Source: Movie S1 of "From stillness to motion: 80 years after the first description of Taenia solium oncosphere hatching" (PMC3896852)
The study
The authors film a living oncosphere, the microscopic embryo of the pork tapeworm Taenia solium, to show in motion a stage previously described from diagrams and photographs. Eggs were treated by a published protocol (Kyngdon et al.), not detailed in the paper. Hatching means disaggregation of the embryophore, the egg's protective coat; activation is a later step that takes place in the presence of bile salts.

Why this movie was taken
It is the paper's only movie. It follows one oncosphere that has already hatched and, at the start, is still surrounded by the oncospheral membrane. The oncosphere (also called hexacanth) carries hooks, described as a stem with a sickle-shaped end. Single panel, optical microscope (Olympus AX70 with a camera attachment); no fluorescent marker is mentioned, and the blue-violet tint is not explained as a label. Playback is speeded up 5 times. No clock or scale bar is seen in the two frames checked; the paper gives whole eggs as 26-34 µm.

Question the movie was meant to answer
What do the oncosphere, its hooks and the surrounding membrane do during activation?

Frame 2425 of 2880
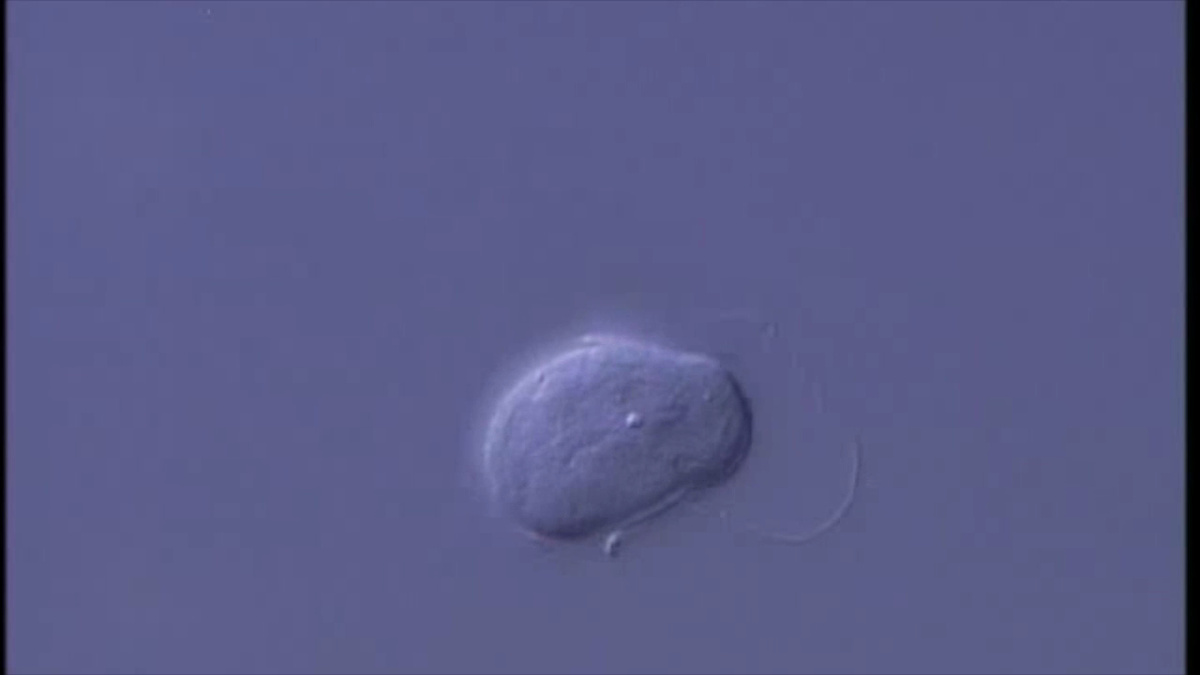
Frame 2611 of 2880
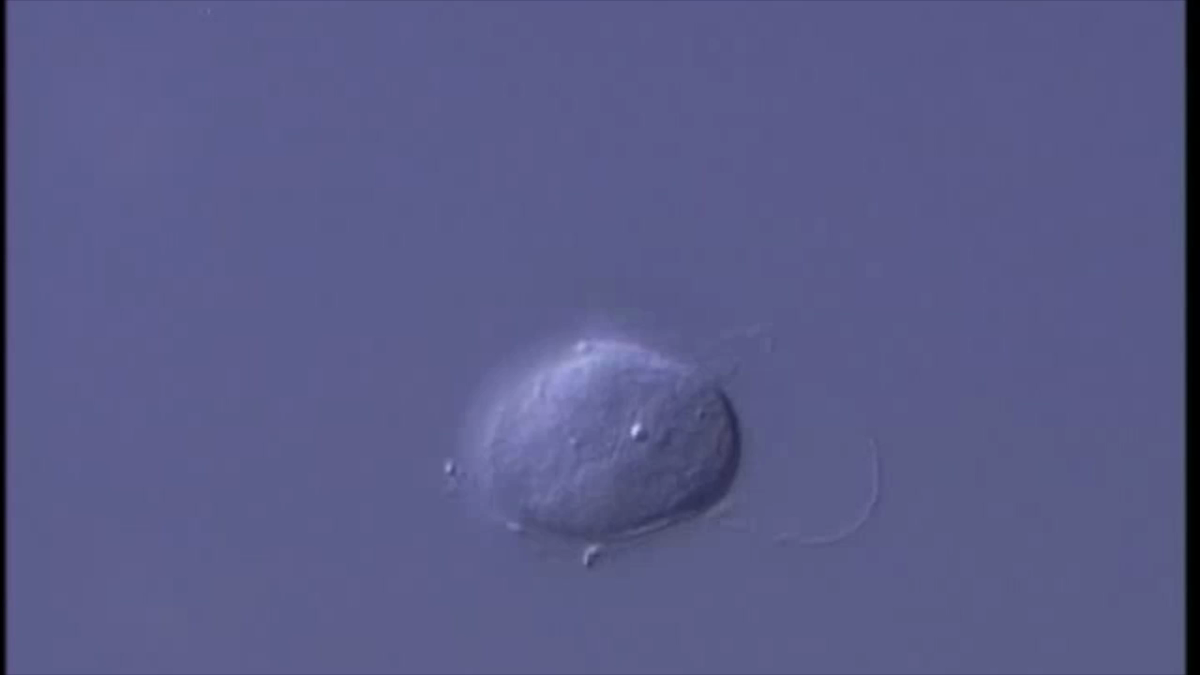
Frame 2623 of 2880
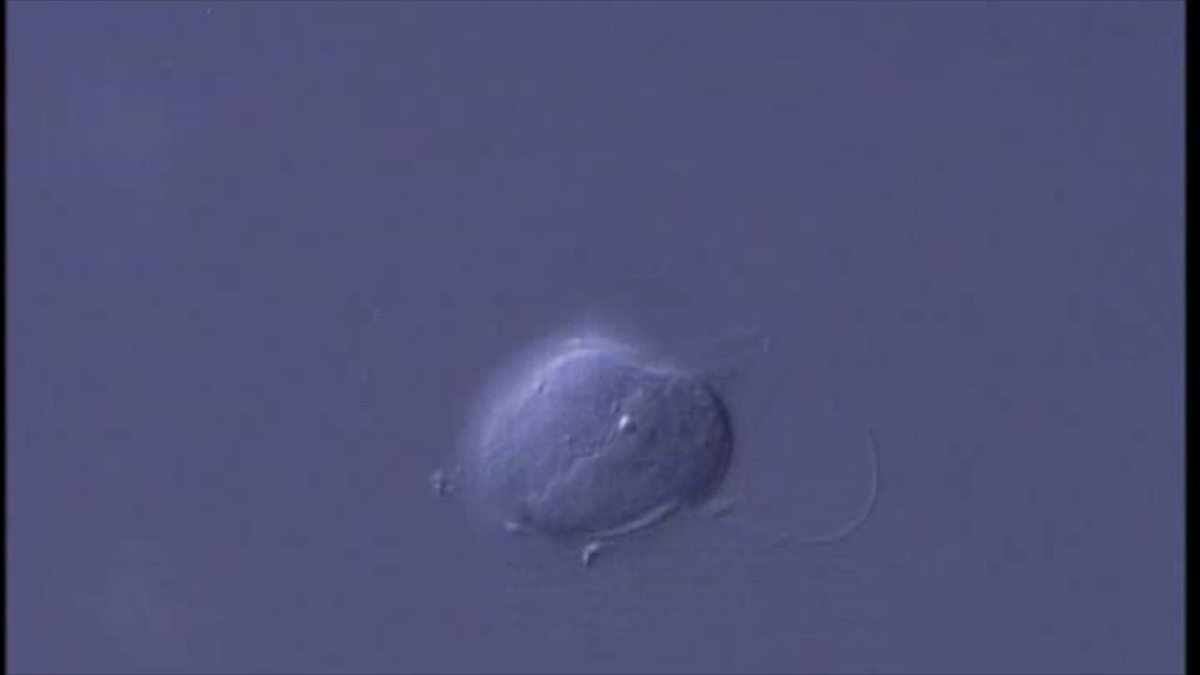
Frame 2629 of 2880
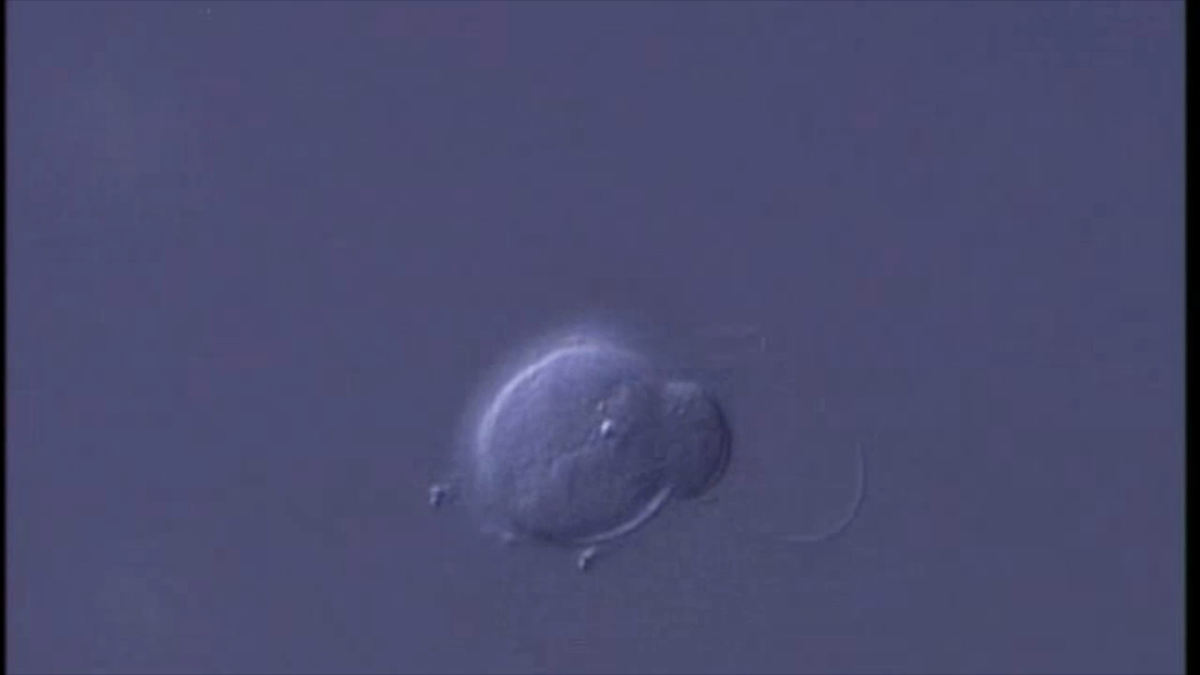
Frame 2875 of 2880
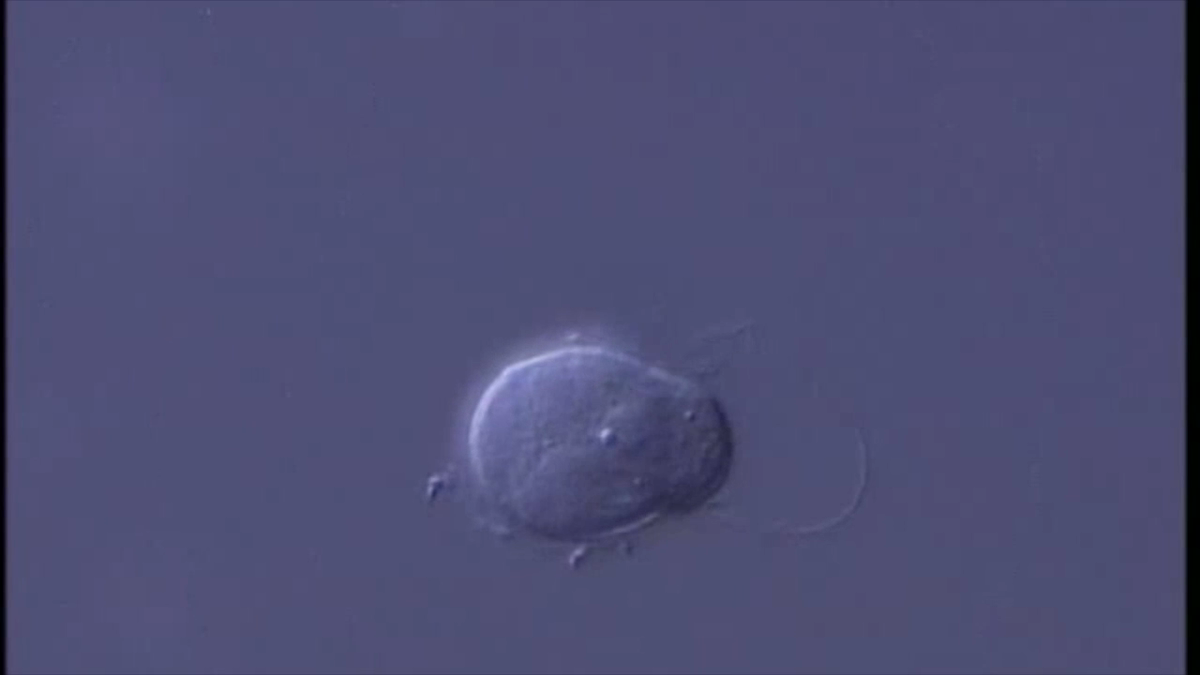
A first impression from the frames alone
The repeated neck may sit at the rim of an opening in an envelope, with the knob partly herniated through it. Seen: the deepest necks form at nearly the same place. At 2464, 2628 and 2629 the thick membrane crescent follows the wider body and stops close to the neck, while no membrane outline is resolved closely around the knob. The notes attribute the neck to a ring of muscle. Inference: a fixed membrane rim could set where the body pinches, while muscle only supplies the pressure. That would make this a partial emergence, and would explain both the constant site and the lack of travel. The notch on the opposite flank has no clear membrane edge, and the crescent may simply lie in another focal plane, so a muscle band remains at least as likely.

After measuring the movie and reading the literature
Tapeworm embryo pinches where its membrane line ends
Late in the film of one embryo, the repeated pinch sits at the end of a membrane line along its flank, as if it were squeezing through a hole, which the authors already suggest, though they say it leaves to the left while the first reader had the small right-hand knob coming out.

A tapeworm embryo must shed its oncospheral membrane before it can invade. Late in this movie one embryo repeatedly narrows into a wide left body and a small right knob. The first reader proposed that the neck sits at the rim of an opening, with the knob herniated through it.

The decisive tests cannot be run here: a membrane dye, a z-stack around the neck, and a freed embryo for comparison. So the cause of the neck is untested. What can be measured is its place.

The place is steady. In 2640-2876 the lower notch stays at x = 657.5 with a median deviation of 5.4 px; in 1200-1480 the deviation was 18.2 px. A bright line along the flank ends there. In frames with deeper notches, line end and notch lie within 10 px in 15 of 17 and 21 of 24 frames in the two late windows, and their small movements agree (rho 0.70 and 0.73 after removing drift). When the notch is shallow the agreement is poorer, 5 of 16 and 15 of 24. The line end and notch share shading, and the line brightens with a light change at 2616-2636.

Part of the description fails. A second thin contour lies close to the knob in 35 of 48 frames after the light change and 0 of 33 before it, so it may be optical. Faint strands run from the neck to the large membrane remnant on the right, so the remnant is on the knob's side. Median knob length falls across windows, 95, 87, 80 and 78 px, which fits a wide body already out and a knob still to come. Within the last window, however, knob length rises with time (rho +0.75, n=30), so steady leftward exit is not shown to the end.

Muscle alone remains a serious rival. Equal or deeper necks occurred earlier at less fixed sites, the largely enclosed embryo could indent elsewhere, and the notch follows body landmarks moderately. No rim was resolved on the upper flank. I put a hole with exit to the left at 58%, a muscle-set site at 27%, the reader's rightward herniation at 8% and an optical effect at 7%.

The source paper already gives the main idea: the embryo escapes "probably through a hole, since a constriction around the embryo is evident", emerging to the left. Figure 1C shows the waist, the remnant at right and the flank line meeting the neck. Only the measurements, in one embryo, are added here.

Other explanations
1. Muscle sets the site, and membrane lying on the flank is indented with the body: about 27%. For: necks as deep or deeper occurred earlier (25.0 px in 1200-1480, 31.2 px in 1700-2005, against 20-21 px later) at less fixed sites; indentations occur elsewhere while the embryo is still largely enclosed (frames 166, 411); the notch follows granule and right pole moderately; a related taeniid oncosphere has somatic muscle. Against: the notch follows the line end more closely than the granule or right pole in both windows, but the granule is mobile and so a weak landmark. 
2. The knob herniates rightwards out of an envelope holding the wide body, the first reader's direction: about 8%. For: the line lies along the wide body; knob length rises in the last window. Against: the large remnant is on the knob's side and connects towards the neck; knob length falls over 2006-2640; the authors state exit to the left. 
3. Optical: the line is a DIC edge of the flank: about 7%. For: it brightens at the light change. Against: present before it and in Figure 1C as a separate line meeting the neck.

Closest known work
Nearest: PMC3896852 (source, opened in full): same movie, same hole-and-constriction reading, with exit to the left. What is left as new is only the measurement of line end against notch and of the looser earlier site, in one embryo. 
PMC4749246 (passages opened): the T. solium oncosphere is stimulated to "tear open" the membrane and hooks help shed it; no neck in those passages. 
PMC6061043 (passages opened): somatic and hook muscle in Echinococcus multilocularis oncospheres; no live escape in those passages. 
PMC5846836 (passages opened): hook region membrane and tegument ultrastructure; no live escape in those passages. 
PMC2575399 (passages opened): Schistosoma japonicum filmed leaving the shell inside its outer envelope; different animal and mechanism. 
Yoshino 1933, cited by the source, was not available to me.

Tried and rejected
First polar outline used a wrong centre; corrected and checked by eye, with small errors at debris on the left and lower edges. A fixed-threshold line end ran into the search limit and was replaced by half-maximum, which failed in 2296-2449. Temporal averages did not resolve an upper rim. Apparent area not used because early outlines include debris. My first report used one pooled knob-length trend (rho -0.47, n=104); split by window it is -0.36, -0.42, -0.30 and then +0.75, so steady shortening to the end is withdrawn. A splice or light artefact at 2616-2636 was checked: neck and line exist on both sides of it.

